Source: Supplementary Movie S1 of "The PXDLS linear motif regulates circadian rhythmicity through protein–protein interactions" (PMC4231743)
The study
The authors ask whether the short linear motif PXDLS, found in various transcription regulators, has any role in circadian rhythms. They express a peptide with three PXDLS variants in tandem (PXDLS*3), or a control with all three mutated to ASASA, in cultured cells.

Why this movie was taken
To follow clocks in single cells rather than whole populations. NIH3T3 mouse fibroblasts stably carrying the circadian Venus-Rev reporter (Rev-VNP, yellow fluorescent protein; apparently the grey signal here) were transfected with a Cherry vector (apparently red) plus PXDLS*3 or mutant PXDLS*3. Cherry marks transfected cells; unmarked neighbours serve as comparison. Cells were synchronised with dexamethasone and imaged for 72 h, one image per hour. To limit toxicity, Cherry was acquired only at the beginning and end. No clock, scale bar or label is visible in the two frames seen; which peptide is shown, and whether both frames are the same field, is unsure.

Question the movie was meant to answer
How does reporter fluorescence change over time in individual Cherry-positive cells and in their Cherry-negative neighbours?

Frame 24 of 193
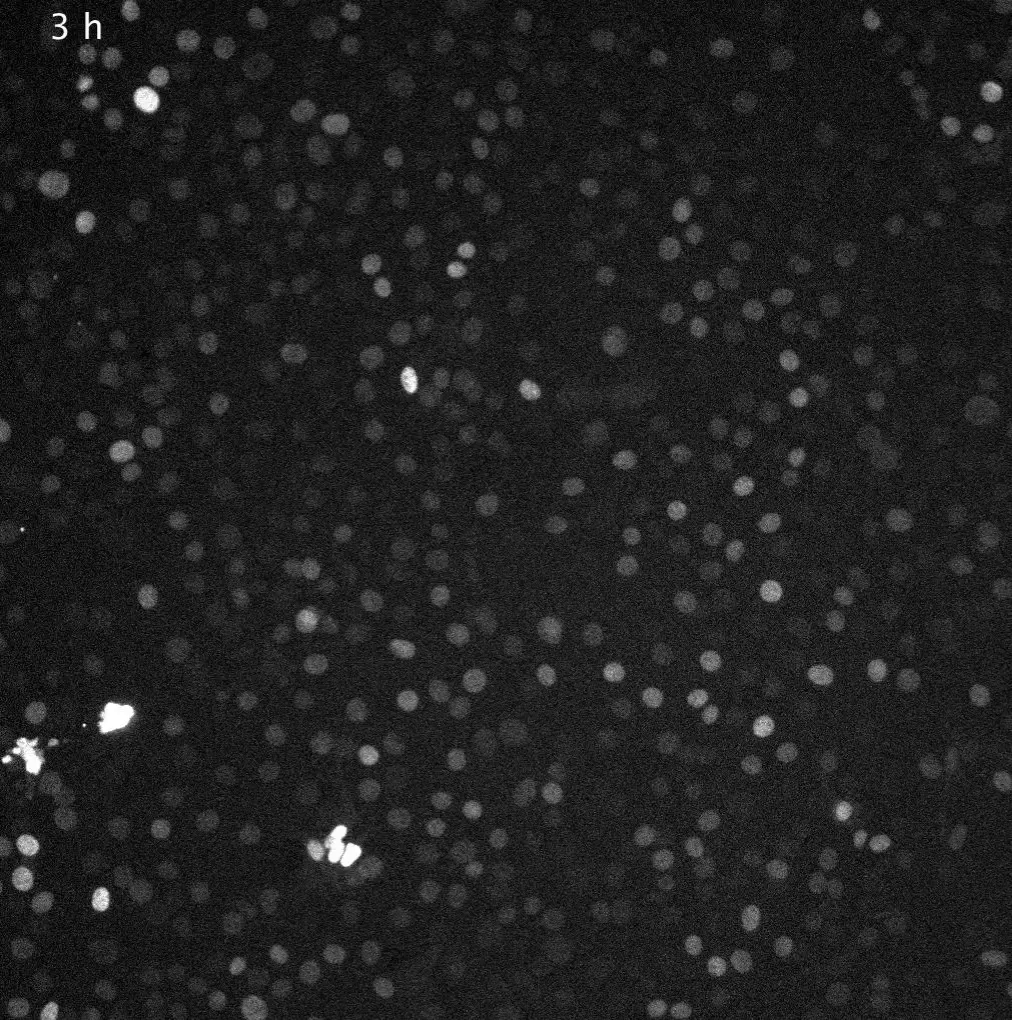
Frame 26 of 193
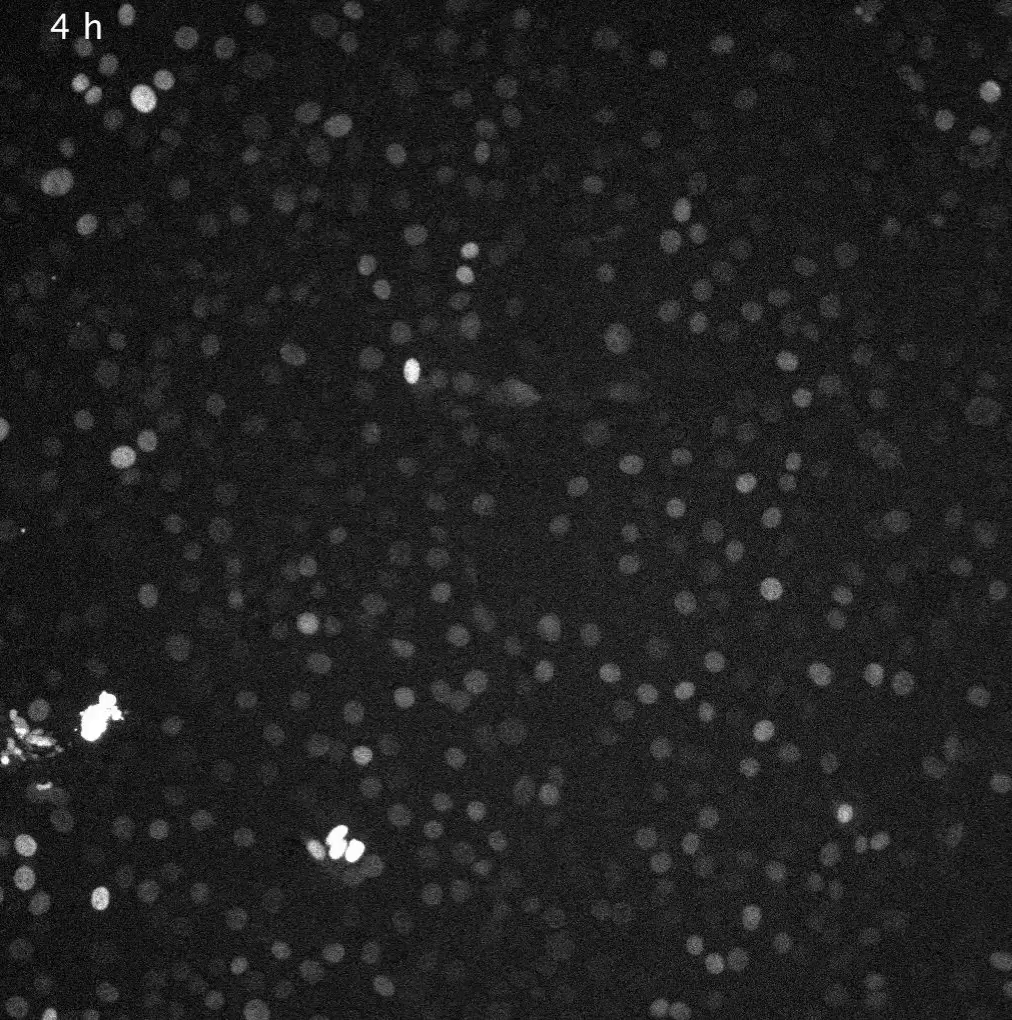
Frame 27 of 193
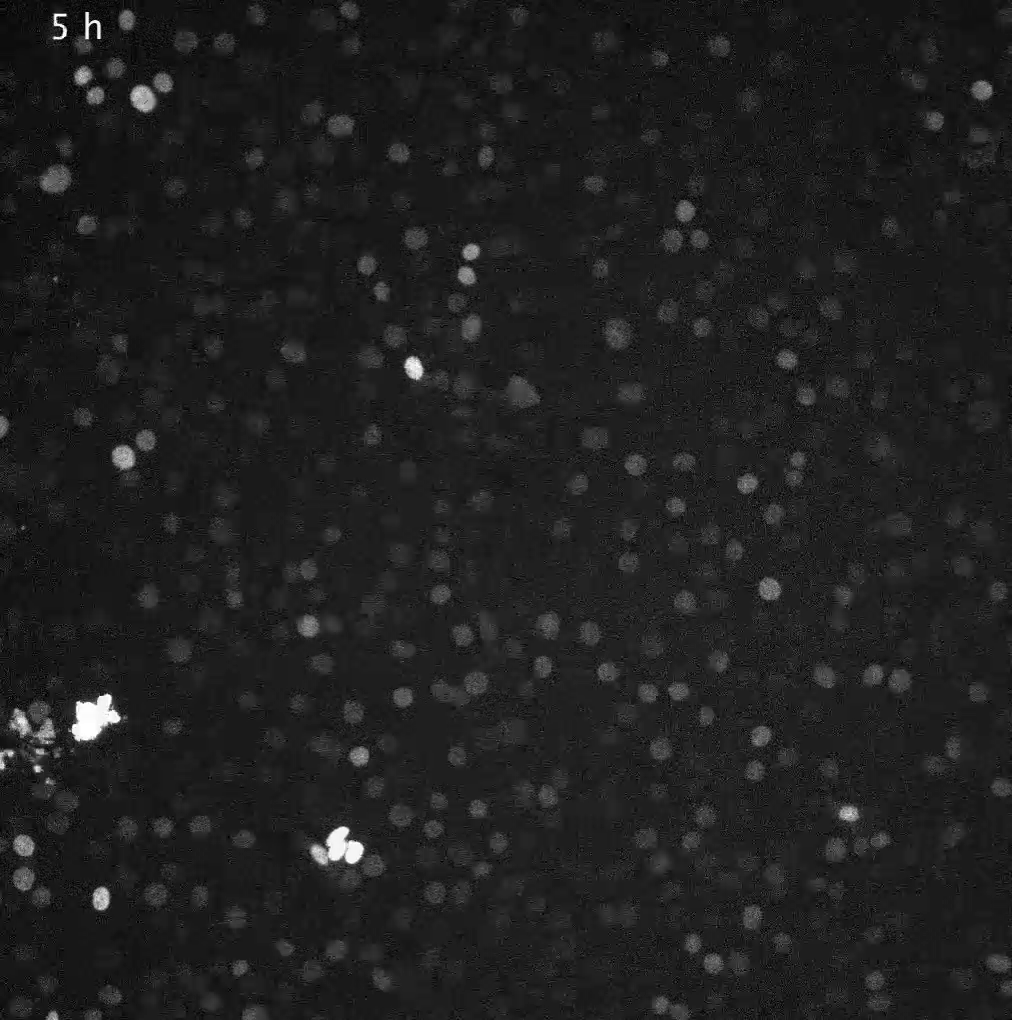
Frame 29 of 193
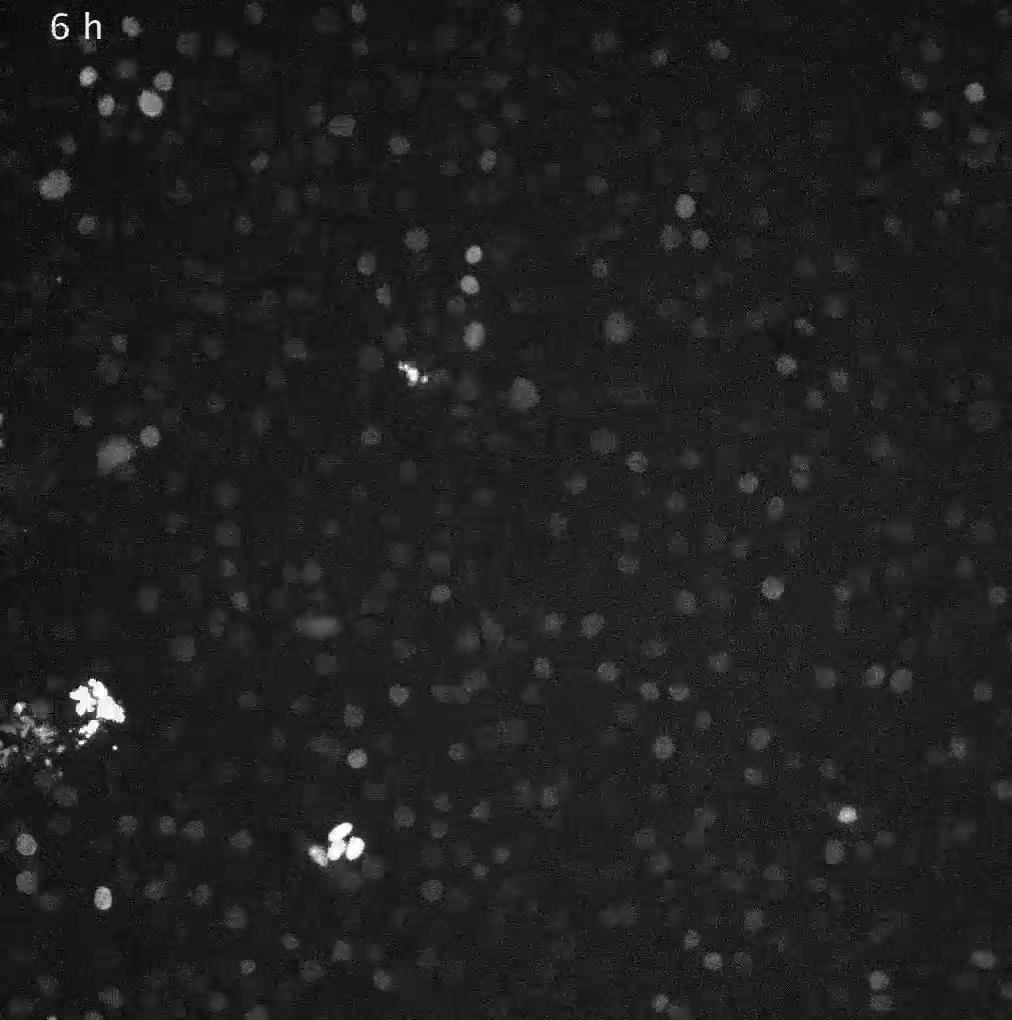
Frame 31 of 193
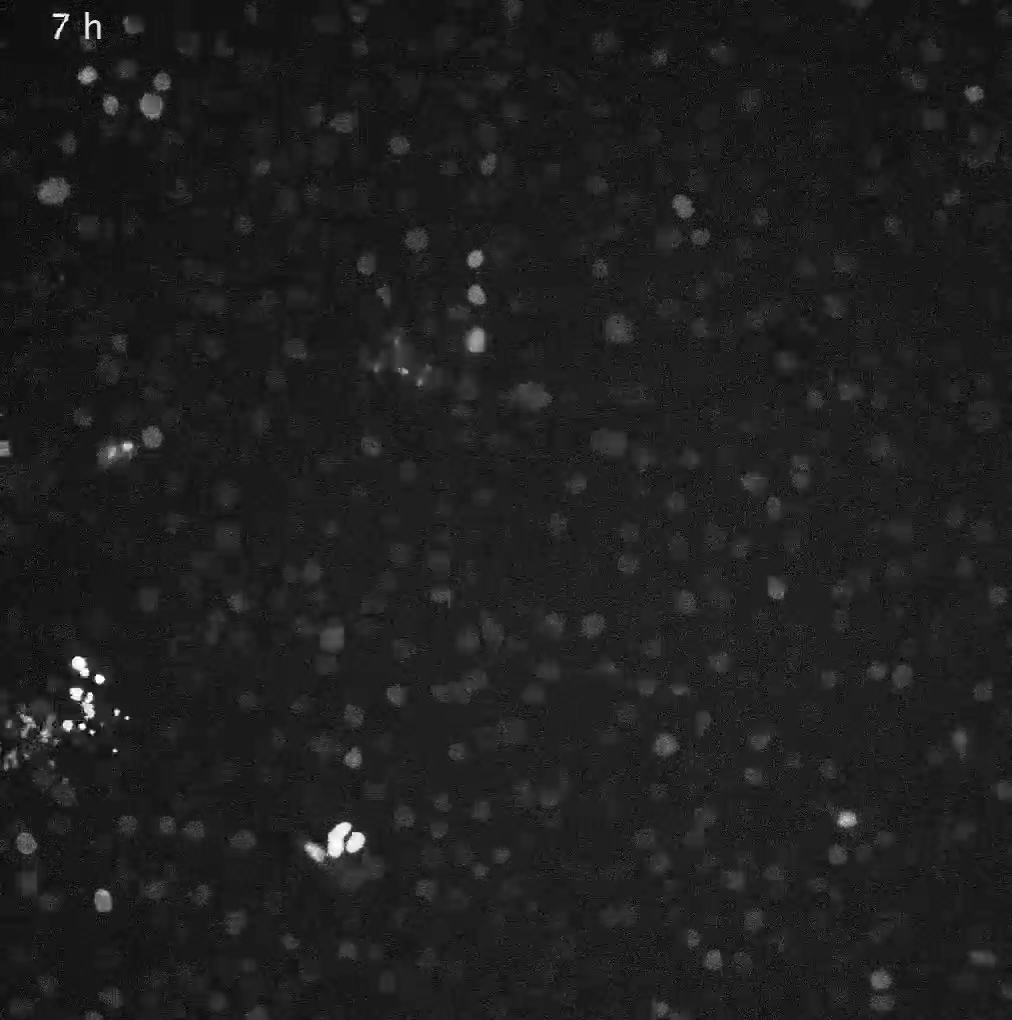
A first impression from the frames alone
Adjacent transfected cells lose nuclear Venus within about an hour of each other and do not visibly divide. Seen: a large nucleus disperses at 3 h and its neighbour at 4 h. The neighbour rounds partly, stays diffuse for many hours and ends as a smear, with no daughters, while unmarked cells divide within one or two frames. A third nucleus in the cluster fragments at 6 h. Established: CtBP binds PXDLS motifs, and CtBP proteins have been linked to mitotic progression. Inference: a peptide competing for CtBP could cause mitotic arrest. Transfection-induced nuclear rupture, or shared ancestry, is equally open, and the peptide shown is unknown.

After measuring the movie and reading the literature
Transfected fibroblasts spill nuclear reporter without dividing
Two touching transfected mouse fibroblasts each spilled their nuclear clock reporter into the cell about an hour apart and neither visibly divided, but the cause is untested, one cell briefly regained the signal, and two similar cells in the companion movie give no reason to blame the peptide.

What could not be tested comes first. The movie has no DNA or envelope marker, one image per hour, and no label saying which peptide is shown. Mechanism and peptide dependence are therefore untested, and no reliable frequency could be obtained: a screen for spreading nuclei found only one of the two focal cells and no Cherry enrichment.

What is seen is narrower and solid. These fibroblasts carry a nuclear clock reporter. In 2 of 2 focal Cherry-positive cells, the reporter leaves the nucleus one hour apart and no daughters appear. The weakly marked spindle cell (B) changes at 3 h into a band 114 px long; its bright neighbour (A) spreads at 4 h. Summed signal falls only 11-12%, so the reporter is redistributed. A third nucleus in the cluster fragments from 6 h. Onset frames are clean; later frames, including the smear at frame 51, are badly compressed.

Normal division looks different. In NIH3T3 reporter cells it gives a 30-60 min dip (PMC4299496). Of three clear whole-cell dispersals in the screen of this movie, the two unmarked ones show paired bodies within 1-2 h, and A does not.

The first reader missed that B re-concentrates its reporter at 4-5 h before losing it again, though one of those two images is blurred. B is also stretched rather than rounded at loss. A further transfected cell, C, spreads twice and twice returns to a compact body without dividing. These features favour rupture or failed import in stressed cells, at about even odds. Faulty mitosis remains a serious rival: A never recovers, C may simply be rounding, and a round cell in the companion movie returns as two or three bodies.

The CtBP-arrest inference is not supported. Two cells in the companion movie behave similarly, although the automatic screen did not recover such events there and that file's peptide is unknown. One point cuts the other way: several PXDLS*3 traces in Figure 3A have abrupt dips while the mutant traces look smoother. Tracking errors could do this too, and no trace can be matched to a cell. The one-hour coincidence is a single pair; shared damage, ancestry and chance remain open.

The passages read of the source do not report these events, and Supplementary Figure S3 was unavailable. Reporter leakage and recovery after interphase rupture is known (PMC8657813). What remains is a modest caution: some drops in single-cell traces may be nuclear leakage rather than clock output.

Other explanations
(1) Faulty mitosis (slippage, or death in mitosis) not due to the peptide, about 30%. For: A is a compact single body; C may round up; the companion movie's round cell returns as 2-3 bodies. Against: B is stretched at loss and returns as one body. Not excluded without chromatin.
(2) PXDLS*3-specific arrest through CtBP, about 7%. For: CtBP1/BARS is linked to mitotic entry (abstract); in Figure 3A several PXDLS*3 single-cell traces show abrupt dips and spikes while mutant traces look smoother, which goes against my peptide-independent reading, although tracking errors could also make such dips and no trace can be matched to a cell here. Against: 2 similar cells in the companion movie, if that is the other peptide; peptide in this file unknown; no daughters is not the same as arrest.
(3) Explanations of the one-hour coincidence: shared ancestry (plasmid expression is usually comparable in daughters, PMC8776997; A and B differ strongly in Cherry), shared damage, or chance. One pair cannot decide.
(4) Compression, focus or shift artefact for the onsets, under 5%.
(5) Circadian decline: a neighbour dims at a constant area of about 216-253 px from 3 to 7 h instead of spreading, so rejected for the onsets.

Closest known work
Nearest: PMC4299496 (opened at passages). Circadian Rev-Erb-alpha-YFP in NIH3T3; envelope breakdown at division gives a 30-60 min dip. Same read-out. Left as new: hours-long dispersal in transfected cells with no visible daughters, 2 focal cells plus C.
PMC8657813 (opened at passages): interphase envelope rupture followed as cytoplasmic NLS-reporter and its nuclear re-accumulation. Same pattern as B; different cells and 5 min imaging.
PMC2915961 (opened at passages): Rev-VNP tracking software; notes poor condition and death of drug-treated fibroblasts imaged every 30 min.
PMC8776997 (opened at passages): plasmid expression appears after mitosis, usually comparable in daughters; bears on ancestry only.
PMC6068344 (opened at passages): peptides aimed at the CtBP PXDLS site; mitosis keywords returned no comparable result.
PMC11071220 (abstract only): CtBP1/BARS needed for mitotic entry, which would predict a block before envelope breakdown.

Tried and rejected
Frequency in Cherry-positive against unmarked nuclei: tried and rejected. The vanishing-nucleus search gave 57 and 32 candidates at 0-30 h, mostly motion, decline or debris. The spreading-nucleus screen gave 13 and 10; it missed B and the companion-movie cell, and Cherry masks covered 15.5% and 39.3% of the fields, so 1 of 292 against 12 of 1,515 nucleus-hours is not a rate of dispersal and shows no Cherry enrichment. Trackers jumped to neighbours for C and for the companion 7-11 h cell at 4-5 h, and gave NaN for the round cell; C and the round cell were re-measured in boxes, while the 7-11 h cell rests mainly on images. Peptide identity and death of A could not be established.

